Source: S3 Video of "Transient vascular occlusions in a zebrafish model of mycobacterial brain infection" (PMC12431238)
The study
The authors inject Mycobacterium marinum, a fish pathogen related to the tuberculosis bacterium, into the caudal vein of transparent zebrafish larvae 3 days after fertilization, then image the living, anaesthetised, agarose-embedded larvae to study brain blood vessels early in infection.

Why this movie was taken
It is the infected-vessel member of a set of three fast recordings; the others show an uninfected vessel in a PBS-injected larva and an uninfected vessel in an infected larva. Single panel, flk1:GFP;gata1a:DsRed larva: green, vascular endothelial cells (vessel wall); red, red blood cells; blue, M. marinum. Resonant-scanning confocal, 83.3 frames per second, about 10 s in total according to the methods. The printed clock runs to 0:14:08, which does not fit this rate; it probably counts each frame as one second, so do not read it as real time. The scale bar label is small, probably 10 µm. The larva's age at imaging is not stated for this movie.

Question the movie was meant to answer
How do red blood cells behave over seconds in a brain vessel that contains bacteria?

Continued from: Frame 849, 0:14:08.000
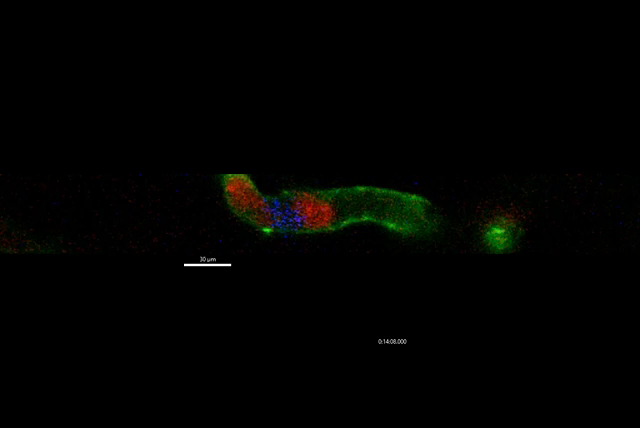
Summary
A brain capillary normally passes red blood cells nearly in single file, pushed by the heartbeat. Here *M. marinum* lies as a clump across much of the lumen, between DsRed-labelled red cells that nearly fill the flk1:GFP-outlined tube. From 0:00:00 to 0:14:08, about 10.2 s at the stated rate and probably some twenty-five heartbeats, no red cell passes and no labelled cell enters the lumen beyond. The column of bacteria and red cells is not perfectly fixed: it slips toward the bend in two steps, just before 0:06:24 and from about 0:08:20 to 0:10:16, by about 0.65 µm in all if the bar is 10 µm. The endothelial wall does not move with it.

A neighbouring vessel stays perfused. Twelve red cells leave it, all one way, at roughly 40–70 µm/s, for example near 0.7 s (0:00:58), 4.6 s (0:06:24) and 5.7 s (0:07:58). Some follow within fractions of a second; others come after gaps of up to 2.8 s. Flow nearby rules out a stopped heart. Bacteria and red cells probably plug the capillary together, but adhesion to endothelium or a low driving pressure could also hold them. Plasma is unlabelled, so seepage remains possible.

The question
Mostly answered for seconds. In this bacteria-containing vessel, red cells stay effectively arrested for the whole recording: they do not pass the clump, travel less than 1 µm, and rock with a probable heartbeat of about 2.5 per second by less than 0.1 µm. The five frames above, from 0:00:00 to 0:14:08, show the same cells beside the same clump. At 0:06:44 and 0:08:56, red cells in the neighbouring vessel show that circulation persists. The companion recordings of uninfected vessels differ clearly: red cells stream one way throughout, at a median near 53 µm/s in the infected larva and faster in the PBS-injected one, where one cell lodged for about 0.4 s at a corner and then moved on.

The movie does not show that bacteria caused the arrest. Its start was not recorded, and this is one vessel in one larva. Whether the arrest lasts minutes or hours cannot be judged from it.

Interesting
1. The plug slips as one piece, toward the bend and away from the lumen free of red cells, some hundred times slower than the flow next door. This argues against rigid fixation to the wall and suggests a small, changing pressure difference. During and after the second slip, red cells in an out-of-focus vessel seem to drift several times slower than before and the neighbouring vessel loses its red cells for 2.8 s, so local flow may have shifted; that link is a guess. I am confident of the slip, not of its cause. Plasma tracer and wider, fast imaging of connected vessels would test it.

2. Red cells lie on both sides of the bacteria. A simple sieve should collect cells mainly upstream, so this may be a mixed aggregate, or cells trapped after flow fell. In other zebrafish larvae, *M. marinum* in brain vessels is mostly outside phagocytes, adheres to the endothelium and grows there into microcolonies (PMC12862661), so an adherent microcolony that narrows the lumen is plausible here. Imaging the blockage as it forms, with labelled thrombocytes and macrophages, would test this.

3. The arrested cells give weaker DsRed than the brightest passing cells, but freely moving red cells in the uninfected vessels also vary several-fold in brightness and the arrested ones hardly dim. Weak DsRed is therefore no sign of damage or bleaching by itself. A viability dye would show whether arrest harms these cells.

